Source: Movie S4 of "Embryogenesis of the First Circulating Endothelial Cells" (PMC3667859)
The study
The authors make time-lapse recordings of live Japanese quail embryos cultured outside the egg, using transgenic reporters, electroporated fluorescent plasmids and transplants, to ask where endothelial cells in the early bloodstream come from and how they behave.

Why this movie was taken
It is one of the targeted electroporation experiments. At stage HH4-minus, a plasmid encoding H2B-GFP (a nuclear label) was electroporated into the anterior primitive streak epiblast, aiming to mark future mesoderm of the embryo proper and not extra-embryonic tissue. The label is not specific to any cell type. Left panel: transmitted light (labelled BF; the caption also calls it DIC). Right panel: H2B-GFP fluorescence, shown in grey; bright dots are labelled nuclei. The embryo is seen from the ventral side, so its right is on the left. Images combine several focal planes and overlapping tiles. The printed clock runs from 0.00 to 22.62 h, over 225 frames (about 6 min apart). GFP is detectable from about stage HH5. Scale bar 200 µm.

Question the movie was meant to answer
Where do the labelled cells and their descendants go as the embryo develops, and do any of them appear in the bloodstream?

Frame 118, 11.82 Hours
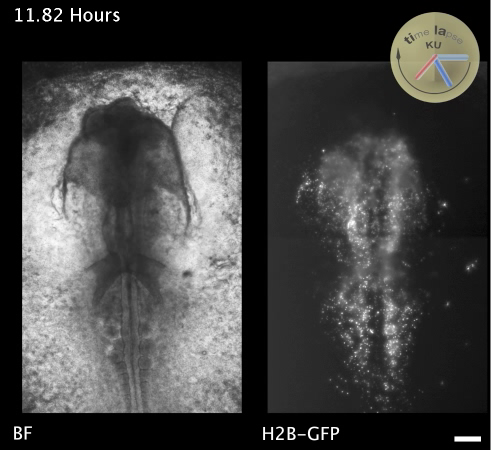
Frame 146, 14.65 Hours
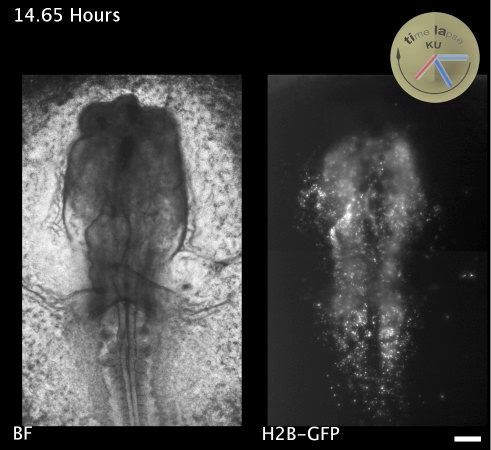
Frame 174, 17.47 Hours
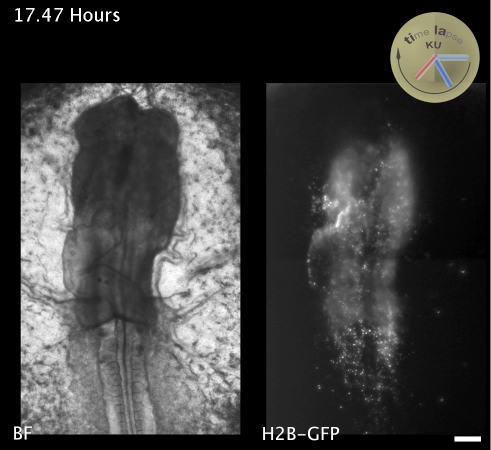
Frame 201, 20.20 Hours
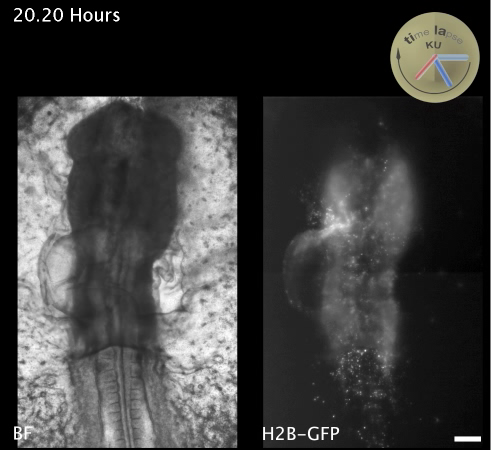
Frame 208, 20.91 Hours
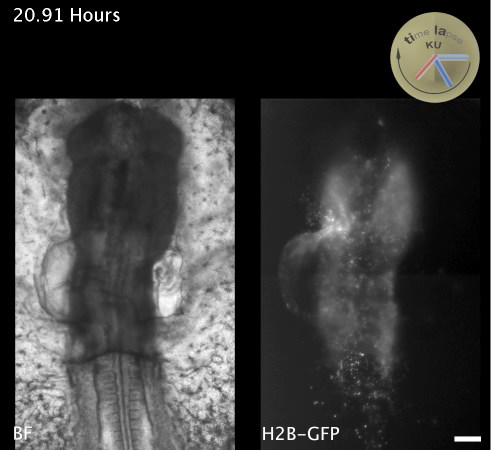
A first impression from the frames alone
A coherent labelled strand joins the lateral head cluster to the heart's arterial end, then fans into fine rays. Seen: a hooked cluster lies on the right lateral limb of the head fold at about 10–13 h. A bright file lengthens toward it along the heart's right anterior edge (13.5–17.4 h), the cluster is drawn inward beside the streak, and from about 20.9 h thin lines appear to radiate from this focus into the head. Established: in birds, pharyngeal mesoderm adds cells to the arterial pole, and the first aortic arch vessels meet the heart here. Inference: the strand may be labelled pharyngeal or outflow tissue, and the rays could be cells along forming arch vessels, a possible route by which embryonic cells enter blood close to the heart. Body folding bringing separate layers into overlap, or smear from beating, are strong alternatives.

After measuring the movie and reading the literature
Labelled band beside the developing heart's outlet
In one quail embryo, on one of its two sides, a bright labelled band comes to lie along the heart's outlet, and a labelled cluster beside the head, first close to the band and then apart from it, is brought up against it again as the body folds; which tissue the band is was not tested.

Nothing available identifies the tissues: there are no markers, sections or single focal planes for this embryo. What follows is one side of one embryo, and the one comparable movie does not repeat it (S5, few labelled cells there).

The first reader saw a lateral head cluster sending a strand to the heart and then fanning into rays. The order is different. The strand is already a medial line at about 10 h, with its peak some 345 um from the hooked cluster. Followed back, the two lie about 121 um apart on the right flank at 5.4 h, part to about 320 um, and reconverge after about 14 h as the head narrows. The dip between them closes at about 16-20 h, then partly reopens. Joining in the image is therefore late, and convergence in projection explains it most simply (inference).

In overlays the strand follows the right edge of the heart tube and later bridges head and arterial limb. Flow takes it back to the bright right rim of the anterior intestinal portal, in heart-forming territory (established). One of two templates on the band agrees closely; the other drifts 83 um and ends near the hook's early position. Early sharing between the lower band and the hook is thus not excluded, and the distal limb was not traced.

The late lines appear gradually from about 19.8 h and hold their orientation for nearly three hours. Random smear would not do that. The beating loop is just as persistent, however, so smear of constant direction remains possible. Vessel, arch mesoderm or a fold of pharyngeal wall would all fit.

Best explanation, about 65%: patchily labelled right heart-field mesoderm becomes pharyngeal floor, arterial pole and outflow, with a lateral neighbour folded against it. Movement of cells from head into heart is untested; looping could stretch the strand, and display brightness appears rescaled. The step to a blood-entry route is unsupported: no cell was seen leaving the lines.

S6 shows a bright right portal rim without framing the outflow; Tie1 movies mark endothelium only. The source paper reports splanchnic mesoderm of head and trunk, some endothelial fate and circulating cells, and warns that the label is not lineage specific. Fig. 4 and Fig. S1 show the method, not this strand. Chick fate mapping already took streak cells through the portals and splanchnic mesoderm to the outflow tract, with sections (PMC3521730). What remains is a live quail view in one embryo. Photoconverting strand and cluster separately at 5-10 h, then sectioning with myocardial and endothelial markers at 22 h, would decide it.

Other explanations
Probabilities overlap where rivals can hold together.
1. Lateral cluster contributes cells to strand or outflow. About 12%. For: 121 um apart at frame 55, one of two band templates traces near the hook's early position, and they touch again by frames 185-201. Against: strand exists about 345 um away before contact; both hook templates stay cranial or lateral to the band to frame 200.
2. Part of the strand or the rays is endocardium or first-arch endothelium. About 20%. For: narrow lines run from the arterial end into the head; Tie1 signal is bright at the heart's ends and in a head line. Against: label not lineage specific; no lumen or flow along the lines resolved.
3. Overlap of layers. About 70% for the 'joining'; about 10% for the strand, which follows the heart edge.
4. Smear or compression. About 5% for the strand, about 12% for the rays: position and orientation last nearly 3 h, but the beating loop is equally persistent, so a constant-direction smear is not excluded.
5. Surface ectoderm or pericardium. About 10%; needs sections.
6. Right-left biology. Weak: summed head GFP right/left is 1.01 at frame 1, 1.15 at 129, 1.32 at 193, on rescaled display; uneven electroporation suffices.

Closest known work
PMC3521730 (opened in passages): chick primitive-streak fate map with dyes and GFP grafts at HH3-3+. Region B descendants are in splanchnic mesoderm and intestinal portals at HH8, heart and splanchnic mesoderm at HH11-12, outflow tract and splanchnic mesoderm at HH15 (n = 6); region A descendants reach cranial paraxial mesoderm, first arch and, in their model, outflow tract. SAME: anterior-middle streak source, portal intermediate, outflow destination. DIFFERENT: chick, fixed and sectioned endpoints with Isl1 staining. LEFT AS NEW: only a continuous live view in one quail embryo, without markers.
PMC3667859 (source, opened): same movie; splanchnic destination stated, no outflow analysis.
PMC8069607 (abstract only): review; pharyngeal/splanchnic mesoderm elongates the outflow tract.
PMC9575135 (abstract only): mouse second heart field also forms arch artery endothelium.
PMC2939056 (abstract only): live Tie1 quail vascular imaging.

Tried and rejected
Sudden onset of rays at frame 209: rejected; my first crop wrongly assumed the tissue moved with the panel, and a fixed crop shows gradual onset. First persistence test: its blank box probably took in the panel edge, giving 0.97; repeated elsewhere, blank still reaches about 0.7 within 209-225, so similarity in that block is weak evidence; across 196-208 rays give 0.79-0.93 against blank 0.24-0.39, but loop and left head match the rays, so the test shows only stable tissue structure. Brightness as cell addition: rejected (rescaled display). Left-right difference as biology: rejected. Round-trip flow error (0-0.11 px) was not accepted as accuracy; template matching was used, with a mixed result (1 of 2 band templates close). My earlier statement that band and hook have fully different histories is withdrawn, because they lie 121 um apart at frame 55.

